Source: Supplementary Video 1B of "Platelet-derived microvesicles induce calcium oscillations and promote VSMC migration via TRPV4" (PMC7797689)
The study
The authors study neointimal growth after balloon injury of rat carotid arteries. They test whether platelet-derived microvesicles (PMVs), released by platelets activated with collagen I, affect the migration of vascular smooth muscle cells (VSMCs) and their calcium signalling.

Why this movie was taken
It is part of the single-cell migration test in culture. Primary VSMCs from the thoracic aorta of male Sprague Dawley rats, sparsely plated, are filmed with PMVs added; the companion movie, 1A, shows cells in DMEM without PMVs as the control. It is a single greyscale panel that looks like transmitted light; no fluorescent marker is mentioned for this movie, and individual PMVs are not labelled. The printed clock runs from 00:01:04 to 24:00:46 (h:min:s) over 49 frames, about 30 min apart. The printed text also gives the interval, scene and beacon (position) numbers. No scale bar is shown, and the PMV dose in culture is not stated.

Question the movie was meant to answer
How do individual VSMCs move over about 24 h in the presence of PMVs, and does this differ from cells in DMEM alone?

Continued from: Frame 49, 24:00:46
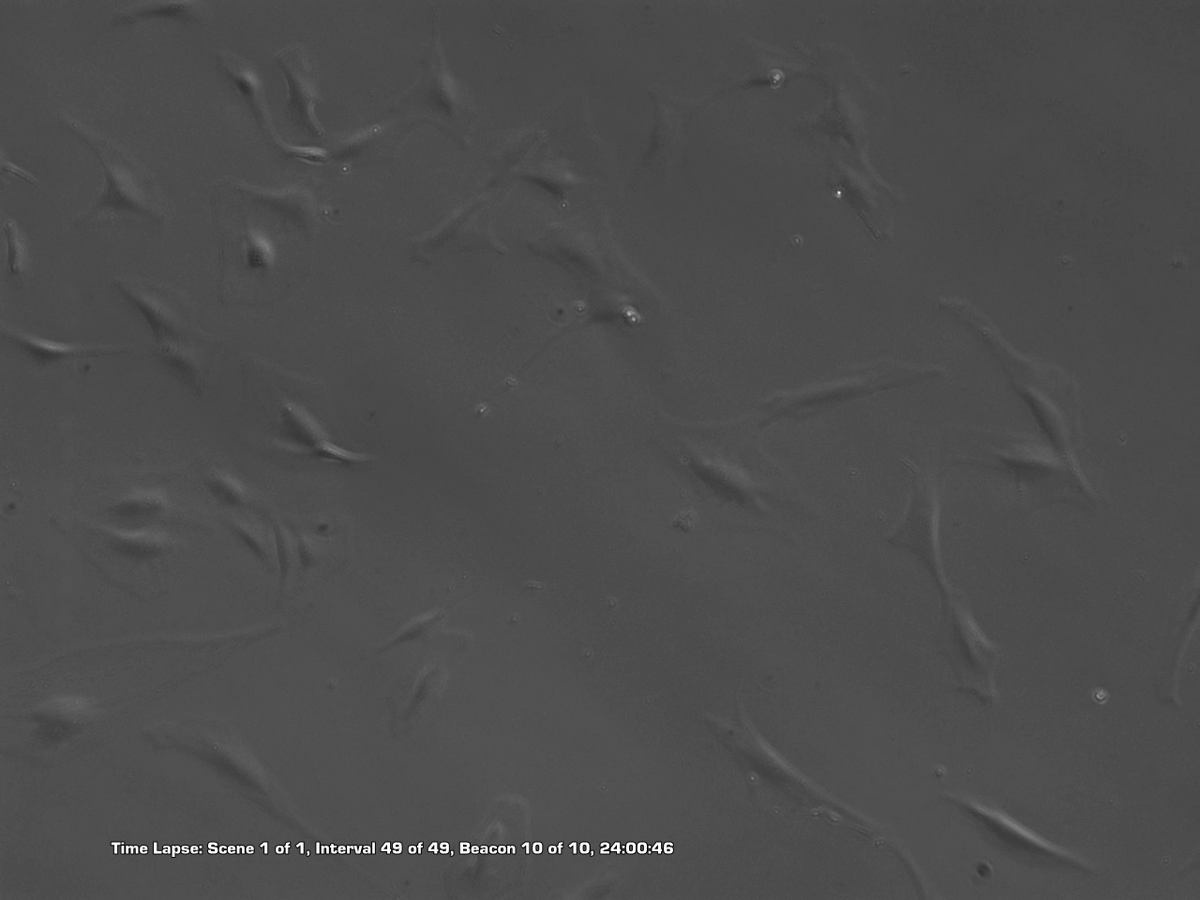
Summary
Cultured aortic VSMCs crawl by cycling protrusion, adhesion, myosin contraction and rear release. Here most ran parts of that cycle repeatedly without lasting travel, but one cell migrated far and another moved about a cell length. At 00:01 they were spread spindles and multi-armed cells with no common heading.

One cell lost its adhesions from 00:31, rounded by 01:31 and had cleaved by 02:01. Its daughters re-attached and separated, remaining linked by a strand that thinned by 04:31 and had probably parted by 08:01. A second division probably occurred at the left edge: refractile at 09:00, two-lobed by 10:00.

The first dividing cell's spindle neighbour crawled in steps along one path. Its body slid from about 03:00 to 05:00, paused, rounded by 08:30, spread as a fan by 10:31, became a spindle by 12:00, and moved again from about 15:00 into the cluster above. There it most likely became the knot of 22:00, which re-spread by 24:01. Its neighbours gained and lost contacts and changed shape as it passed. The upper-left cell first crawled toward the left edge, then from about 13:30 moved back and came to rest as a triangle. Most other cells ended near where they began.

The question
The movie partly answers how VSMCs move with PMVs present. They remain adherent and active, extending, contracting, dividing and exchanging contacts, but most bodies shift by much less than a cell length and share no heading. The spindle neighbour is the exception, travelling roughly 1.5 to 2 times its initial length. Frames 00:01, 03:00, 04:30, 08:00, 16:30 and 24:00 show this best.

The movie alone does not answer whether PMVs change migration, because PMVs cannot be seen and dose and scale are missing. In the one companion DMEM field, rough tracking gave a median net shift about twice that seen here, and cells there also divided and crawled. This pair therefore gives no visible sign that PMVs speed travel, but one field of about 20 to 30 cells per condition, with different crowding and an unstated scale, cannot settle it either way. Tracked speed, path length and persistence from replicate movies of both conditions are needed, separating divisions and correcting field drift.

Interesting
1. One VSMC, if followed correctly, collapsed and re-spread twice without visible division (07:00–10:30 and 21:30–24:00), both times along its migration path. These may be transient contractions, driven by calcium or Rho-kinase, that free a stuck rear. The shape change is clear; the cause is a guess. Image calcium and myosin activity every few seconds to minutes, with and without PMVs and Rho-kinase or calcium-entry inhibitors.

2. The sisters from the first division seem to adopt different shapes: the upper becomes broad with a thin lamella by about 10:30, the lower more elongated and in contact with a neighbour. Local contact or inherited adhesions could explain this. Confidence is moderate for identity, low for cause. Label nuclei, track many sister pairs, and compare isolated with touching pairs on micropatterns.

3. Some cells, notably the lower-right spindle, keep nearly the same position and shape for 24 h while others remodel or travel. This may reflect stable adhesions or a more contractile phenotype. The persistence is clear; the phenotype is unknown. Stain tracked cells afterwards for contractile proteins and focal adhesions.

